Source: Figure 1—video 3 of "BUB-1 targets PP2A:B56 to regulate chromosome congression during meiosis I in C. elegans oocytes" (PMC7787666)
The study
The authors film fertilised oocytes dissected from C. elegans and remove or mutate proteins to ask what PP2A does in female meiosis I and how it is targeted.

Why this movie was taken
It compares a wild-type oocyte (top row) with a let-92(RNAi) oocyte (bottom row), depleted of the PP2A catalytic subunit. Columns, left to right: securin (IFY-1::GFP, green in the merge), histone (mCherry, marks chromosomes, magenta in the merge), and merge. Cytoplasmic securin level is used as a readout of APC/C activity, that is, of cell-cycle progression. Spinning-disk confocal, maximum-intensity projections, registered. The printed clock runs from -100 to 620 s; time 0 is metaphase I, defined as the frame before chromosome separation is detected. Scale bar 10 µm. In the last frame the wild-type panels are blank, probably because that recording is shorter; do not read this as loss of signal.

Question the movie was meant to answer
How do securin level and the chromosomes behave over time with and without LET-92?

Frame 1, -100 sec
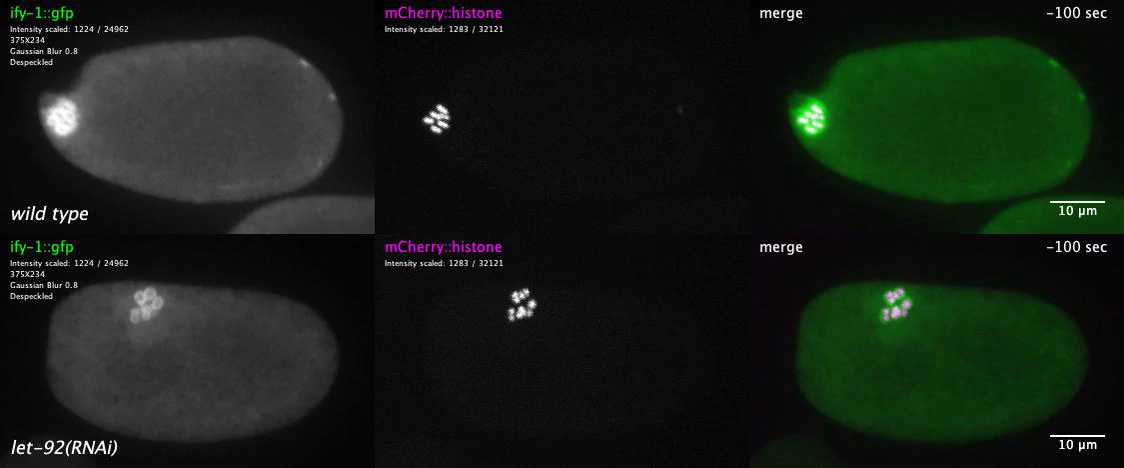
Each fertilised oocyte is in meiosis I, with its chromosomes paired as bivalents (six in *C. elegans*) on a spindle that forms without centrosomes. Normally, securin (IFY-1) holds separase inactive until the APC/C, a ubiquitin ligase, marks securin for destruction. Freed separase then cuts the cohesin joining homologues, and half the chromosomes leave in a polar body. PP2A opposes meiotic kinases. Removing its catalytic subunit, LET-92, asks whether the cell-cycle clock, the chromosome machinery or both depend on it; falling cytoplasmic securin will report the clock.

Both oocytes are still before anaphase: securin fills the cytoplasm and concentrates around chromosomes that have not separated. The wild-type oocyte holds its bivalents as roughly parallel rods in a compact group at one tip of the cell. Securin is brightest on and around them and also fills the spaces between, a cloud that probably marks the spindle region. A faint histone spot near the far end is probably the sperm DNA.

The let-92(RNAi) oocyte already differs. Its chromosomes form a loose, irregular cluster beneath the side cortex, each ringed by weaker securin. Rings are not abnormal in themselves: in normal prometaphase, securin and separase coat bivalents as kinetochore cups (PMC10760073). What is missing is the order of the bivalents and the dense securin between them, which suggests poor spindle assembly or alignment without PP2A, although a single frame cannot exclude an earlier stage or a different viewing angle.

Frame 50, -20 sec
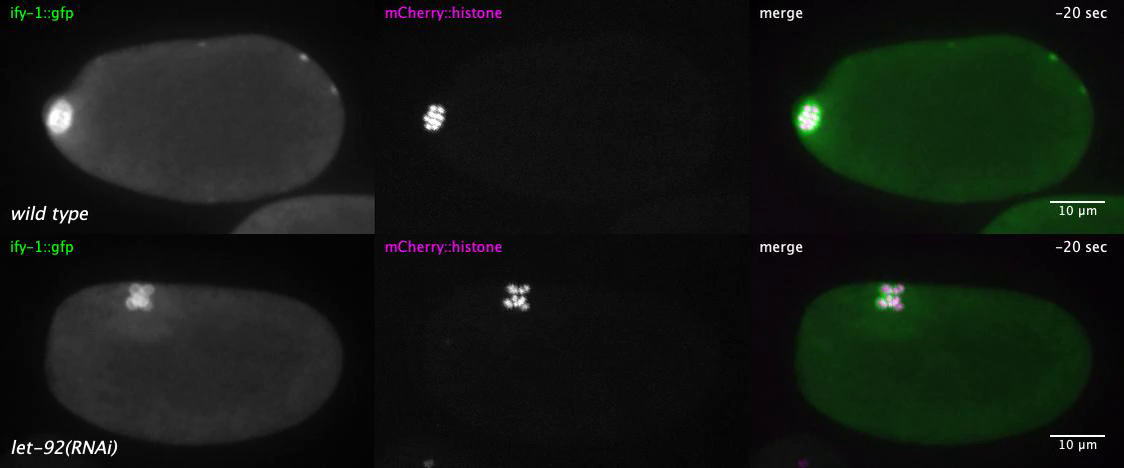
Both oocytes seem to be starting the exit from metaphase: cytoplasmic securin has fallen by about a quarter in each, as expected if the APC/C is switching on. In other wild-type oocytes the fall also begins minutes before anaphase (PMC10760073). The matching falls suggest the cell-cycle clock can advance with LET-92 depleted, and bleaching is not the main cause, because the cell beside the wild-type oocyte barely dims.

In the wild type, the bivalents stay parallel, tilted about 30-45° to the cell's long axis until -40 s, then begin swinging toward that axis and pack closer by -20 s. The securin cloud around them contracts and comes to lie against the cortex at the cell tip. This fits the spindle shortening and rotation known to accompany APC/C activation in *C. elegans* oocytes, which point the homologues toward and away from the future polar body. Securin stays high here even as it thins in the cytoplasm, so the local pool is probably degraded later.

The let-92(RNAi) chromosomes also move toward the cortex, by a little over 1 µm, but they only reshuffle and do not line up. Persistent disorder makes a viewing-angle explanation less likely and strengthens the case for a spindle or alignment defect. Neither oocyte has clearly separated its homologues.

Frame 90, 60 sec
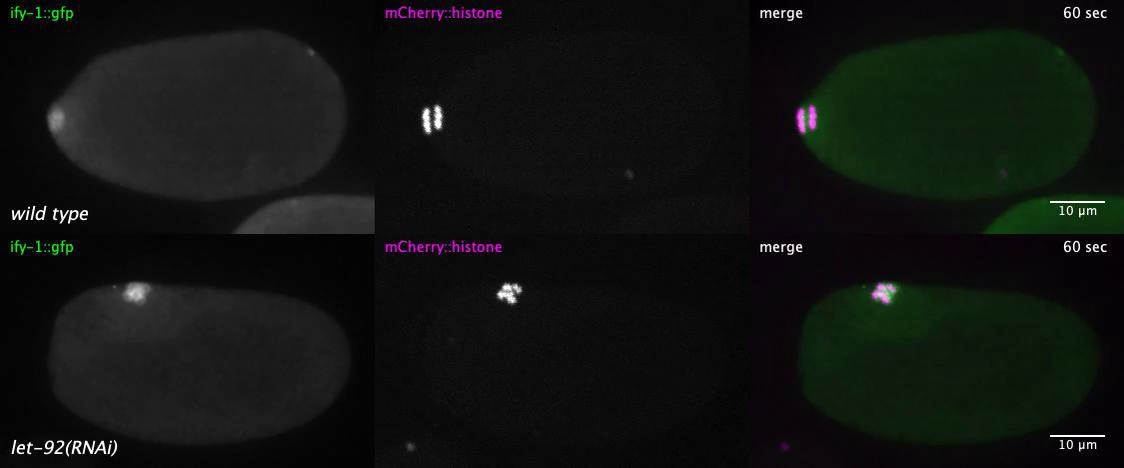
The wild-type oocyte enters anaphase I: its homologues part into two straight, parallel plates about 2 µm apart, one facing the cortex and one facing the cell interior. This orientation sets up the outer set for the polar body. The plates begin to resolve around 20 s, while securin near them is still bright; that local pool drops by more than half by 60 s, and its remnant is brightest between the plates, as on the central spindle in other anaphase oocytes (PMC10760073). Separation therefore starts before securin is gone, probably because freeing part of the separase is enough to begin cutting cohesin. Cytoplasmic securin is about half its starting level, while the neighbouring cell stays nearly constant, which argues against bleaching.

The let-92(RNAi) oocyte has lost the same fraction of its cytoplasmic securin, so the APC/C appears active. Yet its chromosomes keep most of their own securin, down only about 10% since -20 s. Here the chromosomal pool lags behind a cytoplasmic clock that is on time. The chromosomes only draw into a tighter, disordered clump at the cortex, with no two sets visible. Cell-cycle progression and segregation appear uncoupled, probably because the spindle is defective, although these frames cannot show whether cohesin was cut.

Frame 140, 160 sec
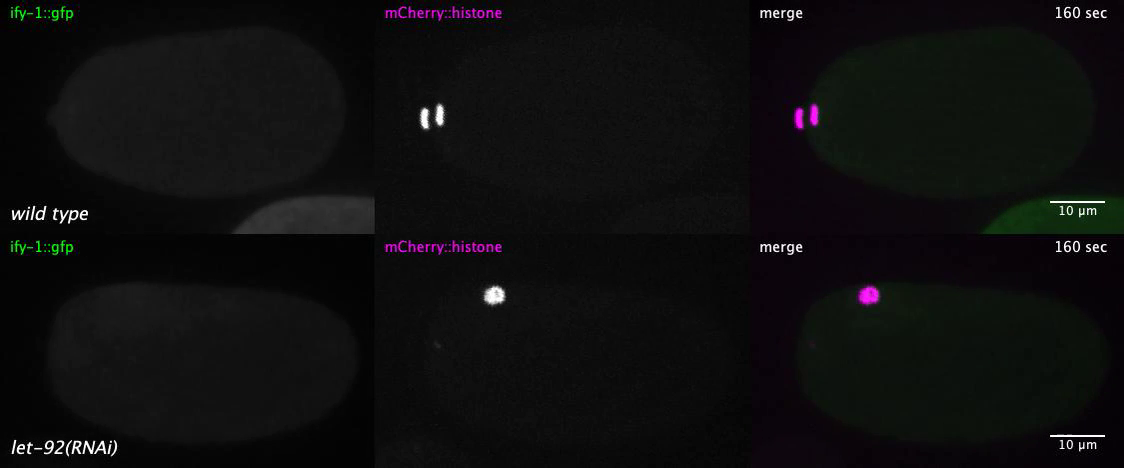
Both oocytes clear the securin held at their chromosomes, so the APC/C reaches this pool with LET-92 depleted, although about 30% of the starting cytoplasmic signal remains in each. The wild-type chromosomal pool fades into the cytoplasm by about 100-120 s and the let-92(RNAi) pool by about 120-140 s, its halfway point falling roughly 45 s after the wild type's. The way time 0 was assigned does not easily explain this lag, because the two cytoplasmic curves nearly coincide. Securin probably leaves disorganised chromosomes later, or is protected there without PP2A. The neighbouring wild-type cell keeps most of its signal, again favouring degradation over bleaching. Bright securin foci at the wild type's far cortex also vanish by 80 s; they are probably the cortical kinetochore-protein filaments, which lose securin at anaphase in other oocytes (PMC10760073).

In the wild type, the homologue sets pause at about 2.2 µm until 120 s, then reach 2.8 µm, staying parallel and becoming more compact. In *C. elegans* oocytes, microtubules elongating between the sets push them apart in anaphase B (PMC10775986), though none are labelled here. A small bulge at the cell tip by 160 s, over the outer set, is probably the start of polar body extrusion.

The let-92(RNAi) chromosomes instead merge into one round mass under the cortex, their individual outlines mostly lost by 120-160 s. Probably no bipolar spindle separates them, even though securin loss should have freed separase.

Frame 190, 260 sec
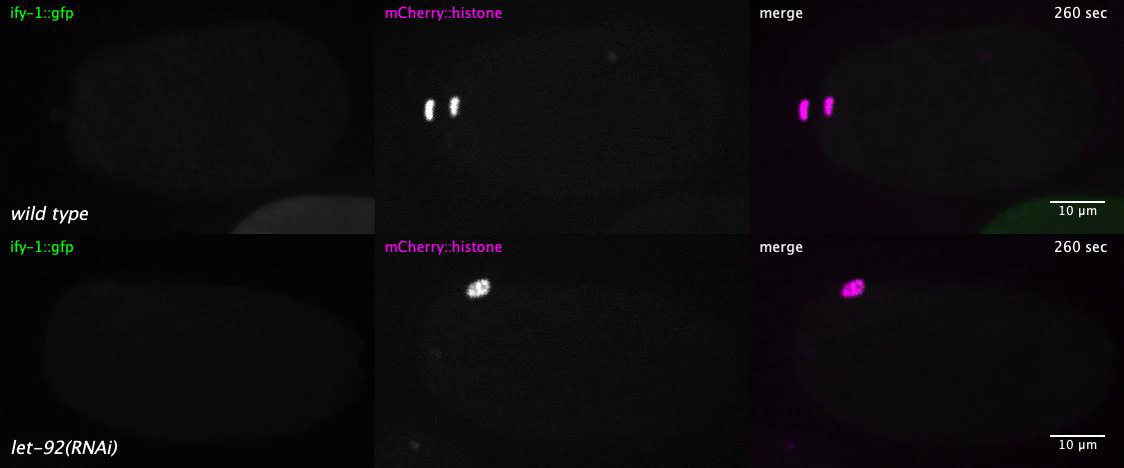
The wild-type oocyte is in late anaphase I and is pinching off its first polar body. Its homologue sets move apart from about 2.8 to 4.6 µm, more than twice as fast as over the previous 100 s, without losing their parallel order, as expected if microtubules between them keep elongating. The outer set sits in the small cortical bud, while the inner set withdraws with the rounding cell tip. The bud's base narrows, probably as an actomyosin ring constricts between the sets, though membrane closure cannot be seen.

The let-92(RNAi) oocyte still does not divide its chromosomes. Their mass drifts about 3 µm along the cortex and stretches into an oval, but no gap splits it. Lumps and holes reappear within it, so the earlier merging was probably close packing rather than fusion. The stretching may reflect weak, disorganised spindle forces, or simply a turning clump.

Residual cytoplasmic securin falls further in both, to about 15% of the starting level. The neighbouring cell now dims too, losing about a third of its signal in 100 s after only about a tenth in the previous 260 s. Steady bleaching would slow with time, so this acceleration suggests the neighbour is switching on its own APC/C.

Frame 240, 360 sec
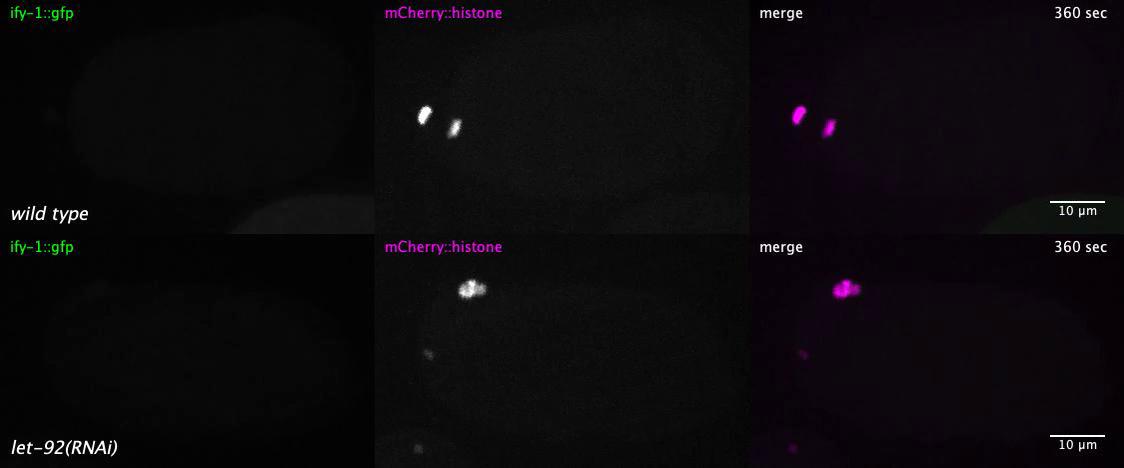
The wild-type oocyte has finished distributing its homologues into two compartments and is probably moving from anaphase I toward meiosis II. The two sets grow from about 4.6 to 6.1 µm apart, nearly as fast as in the previous 100 s, so elongation between them is probably still under way. From about 320 s they also tilt and slip sideways relative to each other, no longer facing squarely. This probably means the microtubules between them are bending or losing their hold as the polar body is cut off; a dim gap now lies between the bud and the oocyte, though microtubules and membrane closure are not labelled. The inner set's dimming, deepest at 340 s and partly reversed by 360 s, probably reflects movement in depth, not DNA loss.

The let-92(RNAi) chromosomes remain one attached group, but from about 300 s a dimmer lobe pushes out along the cortex. It could be a few chromosomes loosening from the clump, or the clump turning; its unequal size and lack of a gap argue against ordered homologue separation.

Securin does not visibly recover in either oocyte, so neither shows a reset of this clock yet. The neighbouring cell keeps dimming, probably on its own later meiotic schedule.

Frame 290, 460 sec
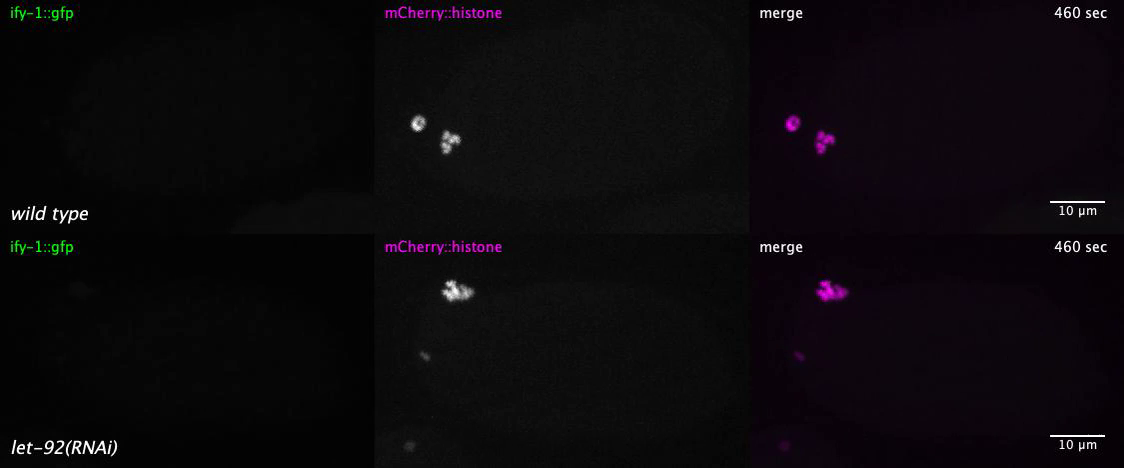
The wild-type oocyte appears to leave anaphase I and prepare its retained chromosomes for meiosis II. From 380 s the inner set abruptly loses its plate shape, and by 400-420 s it has spread into about four or five distinct bodies, probably sister-chromatid pairs, some overlapping. They probably come loose as the anaphase spindle disassembles, then draw closer by 440-460 s, perhaps as a meiosis II spindle begins to gather them. The outer set stays compact, then rounds up into a small ring by 460 s, as if no longer under the same spindle forces; the ring could also be a plate seen end-on. The centres of the two sets reach their greatest distance, about 8 µm, at 400-420 s as the inner set spreads and slides sideways, then come back to about 6.6 µm by 460 s. Segregation has therefore peaked and the sets are no longer held apart.

The let-92(RNAi) chromosomes also become more distinct, with lumps and notches sharpening from 420 s, but they remain one cluster, which slides nearly 3 µm along the cortex toward the cell tip. This may be a similar loosening, without prior segregation. A faint securin haze at the cluster is too weak to show resynthesis, and neither cytoplasm recovers.

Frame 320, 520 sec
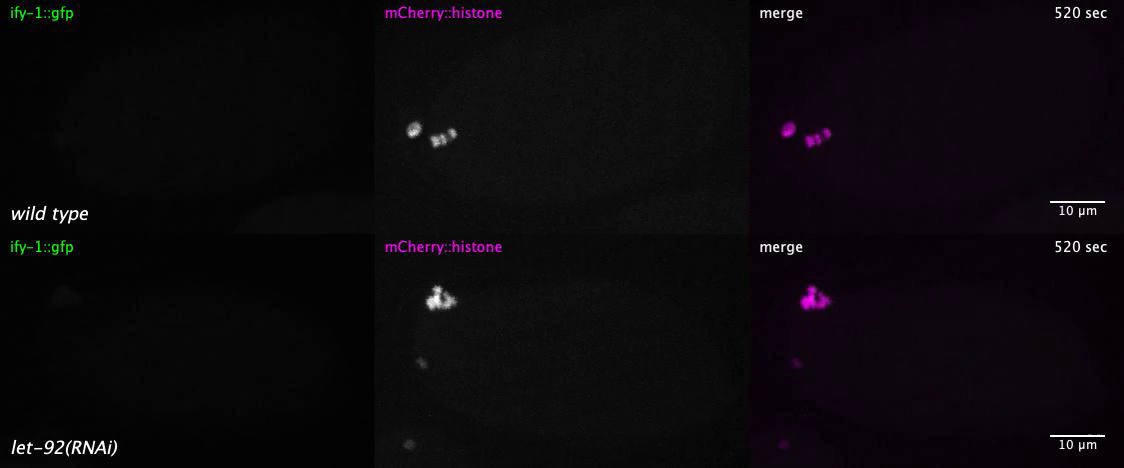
The wild-type oocyte is probably gathering its retained chromosomes onto a meiosis II spindle. They stay in an open, lobed cluster until 480 s, then draw into a short row by 500 s that is straighter by 520 s. The row points inward from the cortex, as expected of a metaphase plate on a spindle lying parallel to the cortex before it rotates, though a turning cluster seen on edge could look similar. The outer set stays compact; its brief brightening at 480-500 s, reversed by 520 s, probably reflects tumbling or depth, not condensation. The centres of the sets close from about 6.6 to 5.4 µm, so nothing is still pushing them apart.

The let-92(RNAi) chromosomes travel about 3.5 µm in 60 s around the shoulder of the cell toward its tip, faster than before, perhaps carried by cortical or cytoplasmic flow. They reshuffle around a small gap, with a lobe pointing outward, but neither tighten overall nor form a row. The faint securin haze moves with them and brightens slightly while histone signal and cytoplasm do not, so it is chromosome- or spindle-associated and may be newly loaded. The rise is close to the detection limit, and the wild-type inner set shows a similar trace.

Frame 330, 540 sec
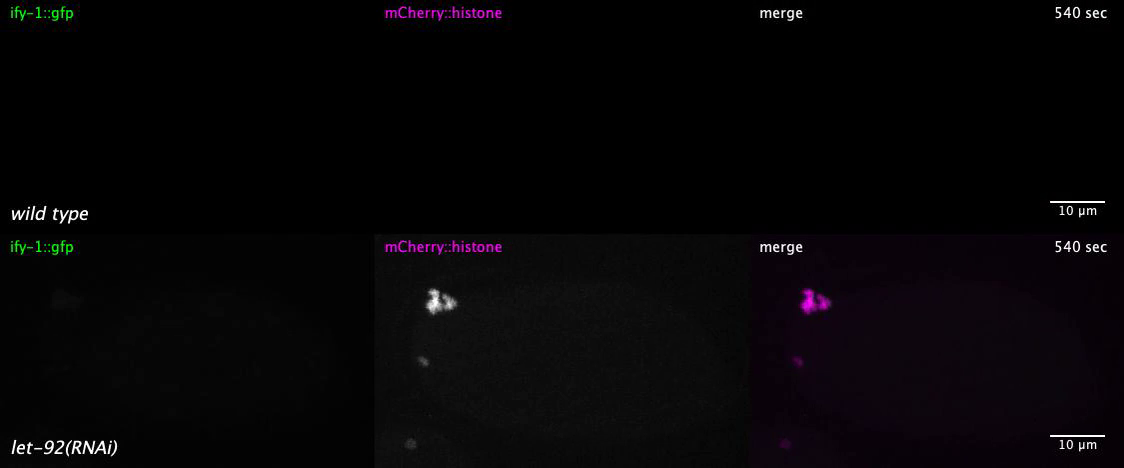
The let-92(RNAi) oocyte keeps rearranging its chromosomes without segregating them. Over these 20 s, the small internal gap opens into a notch between a larger lobe and a smaller one that lie side by side along the cortex. The lobes are unequal, still touching or nearly so, and the cluster hardly widens. This looks more like chromosomes shifting within a loose cluster, or the cluster turning, than a late anaphase, in which two matched sets would move steadily apart. Weak or disorganised microtubule forces could produce such reshuffling, but no microtubules are labelled.

Securin stays very low in the cytoplasm, so the oocyte shows no rebuilding of its general pool for another division. The faint haze at the cluster remains and is marginally stronger than at 500 s, which leaves room for a small amount of reloading on the chromosomes.

The wild-type recording ends after 520 s, so its blank panels say nothing about that oocyte. From here the let-92(RNAi) cell has no time-matched control, and whether the wild-type row would have rotated and divided is not shown.

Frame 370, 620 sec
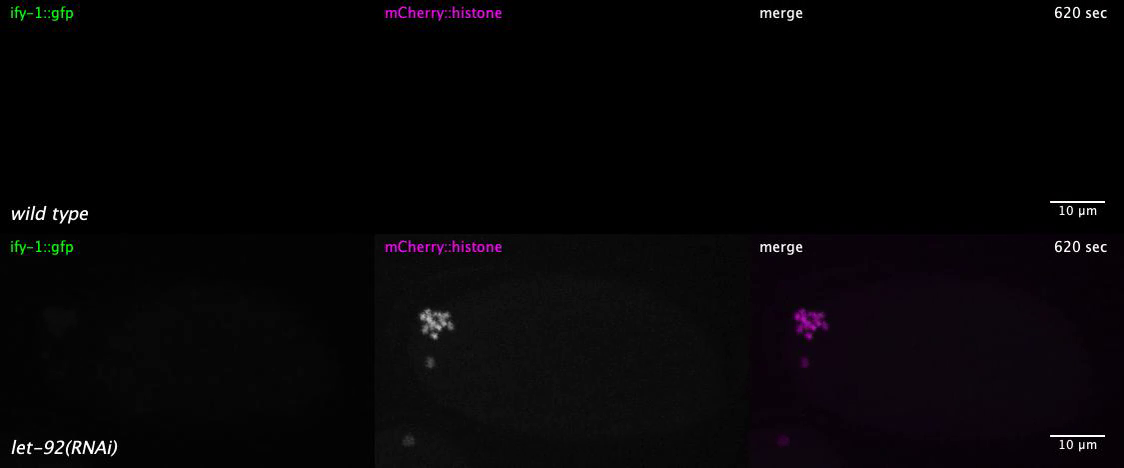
The let-92(RNAi) oocyte loosens its chromosome mass into many small bodies but still does not divide it. The lobes separated by the notch stay connected, and by 600-620 s they become one open, radiating cluster of roughly ten resolvable bodies. This supports rearrangement over a late anaphase.

The number of bodies does not show whether homologues have come apart. Six bivalents, each bilobed, also gave about ten resolvable lobes at the start of this recording, over a similar area. The cluster has therefore returned to about the openness it had before securin fell. That could mean intact bivalents spreading again, or freed homologues that no working spindle pulled away. The dimmer chromosomes probably reflect this spreading, bleaching or depth, not decondensation, since they remain discrete.

The cluster also shifts nearly 4 µm toward the cell tip, continuing its slide, perhaps carried by flow or cell-shape change. Securin remains a faint, roughly steady haze that follows it, with no cytoplasmic recovery. The movie therefore ends with the securin clock having run through meiosis I, but with all visible oocyte chromosomes still in one group.

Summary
Meiosis I depends on a clock and a machine. The APC/C destroys securin, freeing separase to cut cohesin, while the spindle aligns and separates homologues. At -100 s both oocytes hold securin, but only the wild type has ordered bivalents; the let-92(RNAi) chromosomes form a loose cluster. Cytoplasmic securin then falls almost identically in both, to about half by 60 s and 15% by 260 s. The chromosome-associated pool goes later, about 45 s later in let-92(RNAi). Wild-type bivalents turn to face the cortex, and homologues part into two plates by 60 s, pause near 2.2 µm, then move apart to about 6 µm by 360 s, the outer set in a probable polar body. From 380 s the inner set loosens, and by 500-520 s it gathers into a row, probably on a meiosis II spindle. The let-92(RNAi) chromosomes move to the cortex, clump by 120-160 s, slide toward the cell tip, and open again by 620 s, never forming two matched sets. PP2A therefore appears necessary for ordered segregation but not for securin loss, probably through spindle assembly.

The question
Cytoplasmic securin falls with the same timing with or without LET-92, whereas only the wild-type chromosomes align and segregate. The movie shows this contrast clearly for these two oocytes: compare -100 and 60 s for securin and first separation, 360 s for outcome, and 620 s for the depleted oocyte's still undivided cluster. The cell beside the wild type stays nearly constant until about 160 s, so bleaching does not explain the main fall. The movie only partly answers the wider question. There is one oocyte per condition, time 0 is uncertain without clear separation, and the wild-type recording stops after 520 s. Neither microtubules nor cohesin are labelled. Companion recordings from the study support a spindle defect: ASPM-1 marks two poles in a wild-type oocyte but many foci, then a ring around the chromosomes, in a let-92(RNAi) oocyte. The state of cohesin remains unknown.

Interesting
1. In the let-92(RNAi) oocyte, chromosomal securin reaches half its excess near 90 s, against about 45 s in the wild type, although the cytoplasmic curves coincide. PP2A or a bipolar spindle may help remove securin locally. Confidence is moderate for the lag, from one oocyte each, and low for the cause; imaging securin and separase together in many oocytes, with and without a spindle, would test it.

2. Before anaphase, securin fills the spaces between wild-type chromosomes but mainly rings them after LET-92 depletion. Rings resemble the normal prometaphase kinetochore cups (PMC10760073), so the depleted oocyte may be stuck in an earlier arrangement, or securin may need a spindle to concentrate. Co-imaging tubulin and securin, and disrupting the spindle in wild type, would separate these.

3. A faint histone body, perhaps sperm DNA, lies about 14 µm from the depleted cluster at 360 s but only about 7.5 µm at 620 s, mostly because the cluster moves. In the wild type, the likely sperm DNA is far away early on. This could be chance or altered cytoplasmic flow. Confidence is low; labelled sperm DNA and yolk-granule tracking in many oocytes would tell.

